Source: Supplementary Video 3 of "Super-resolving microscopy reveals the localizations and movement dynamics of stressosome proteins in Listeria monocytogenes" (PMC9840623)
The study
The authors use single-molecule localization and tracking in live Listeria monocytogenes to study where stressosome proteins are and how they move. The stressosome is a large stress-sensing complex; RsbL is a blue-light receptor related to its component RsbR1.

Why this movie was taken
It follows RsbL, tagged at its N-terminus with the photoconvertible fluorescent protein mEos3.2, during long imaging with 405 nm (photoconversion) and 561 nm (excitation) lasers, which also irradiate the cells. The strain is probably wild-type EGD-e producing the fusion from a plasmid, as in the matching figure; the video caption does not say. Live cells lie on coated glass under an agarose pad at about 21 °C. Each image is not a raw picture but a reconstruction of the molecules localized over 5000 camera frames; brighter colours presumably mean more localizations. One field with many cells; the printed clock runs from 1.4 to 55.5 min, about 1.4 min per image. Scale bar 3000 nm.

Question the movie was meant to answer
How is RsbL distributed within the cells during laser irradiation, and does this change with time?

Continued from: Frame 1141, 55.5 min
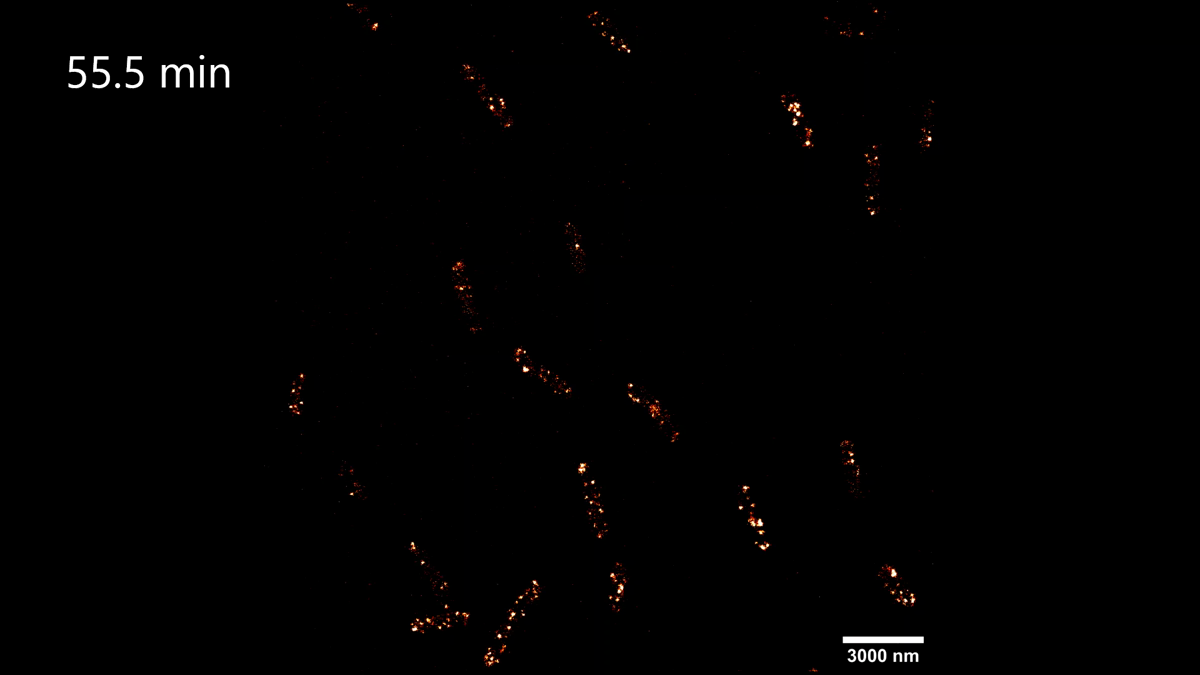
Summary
RsbL is a LOV-domain blue-light receptor. From other work, it feeds into stressosomes that hold the kinase RsbT until stress frees it to start SigB activation. At 1.4 min, RsbL fills most rods evenly from pole to pole, as expected for freely diffusing protein or many scattered complexes, and its density varies between cells. Dense spots then multiply. In twelve of the less dense rods they rise from about ten per image in the first 8.5 min to 30 to 43 between 18.5 and 41.3 min, while total signal roughly halves, and then fall to about twenty by the end. RsbL also shifts in place in most rods, from densest along the axis to denser near the edge, and from even along the length to enriched at poles and midcell, leaving the probable nucleoid regions emptier. Individual spots usually last one or two reconstructions, but the long rod's polar site and the curved cell's midcell site are occupied again and again. Slow RsbL-containing complexes or aggregates probably produce the spots, while depletion of convertible mEos3.2 probably thins the mobile pool. No growth or division is evident.

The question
The movie shows that the RsbL pattern changes during irradiation: dispersed at 1.4 min, mixed at 14.2 min, mostly spotted from 27 min, with shared favoured places (poles, midcell, edge). Fading alone does not explain this. Stray single spots on the glass keep nearly the same brightness, so display scaling is roughly constant, and spots increase in rods too dim to have hidden them. Light- or damage-driven clustering is therefore the better reading, and light sensing is plausible here: RsbL binds its flavin less well above 26 °C, so 21 °C suits it, and its light-activated state decays with a 95-minute half-life, longer than the movie (PMC7358398). The cause is still not shown. One mEos3.2 molecule blinks repeatedly (PMC7536177), so immobilized single molecules could look like clusters, and field-wide steps at 27 and around 38 to 40 min, seen on empty glass too, are imaging effects. In the authors' RsbR1 movie, signal does not fall steadily over 37 min and no polar enrichment builds up, so the RsbL change is not automatic for mEos3.2 fusions, if exposure was similar. Molecule counts, tracking and an unirradiated control are needed.

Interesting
First, RsbL comes to avoid the middle stretches of each half-cell, where the nucleoids probably lie. I am confident of the pattern up to about 48 min, but not of the cause. Nucleoid exclusion works best for complexes above about 50 nm in E. coli (PMC5966378), which would point to large assemblies or aggregates. The edge bias could instead reflect membrane-bound complexes, since RsbL was found with RsbR1 in membrane but not cytosolic fractions (PMC7705745). A nucleoid dye, a tagged ClpB as aggregate marker, and a strain lacking the membrane anchor Prli42 would separate these.

Second, rods with high and low initial density both end up spotted, though the dense curved cell stays filled longer. Clustering may not need high RsbL levels. Confidence is low, since background hides spots in dense cells. Titrated expression and a LOV mutant unable to form its light-activated adduct would help.

Third, rods show no elongation over 54 minutes; apparent lengths change by only a few percent in the first half hour and later shrink slightly as sparse localizations mark the ends less well. Phototoxicity, the stress response or simply slow growth at 21 °C could explain this. Comparing growth of irradiated and unirradiated cells, with and without SigB, would separate these.

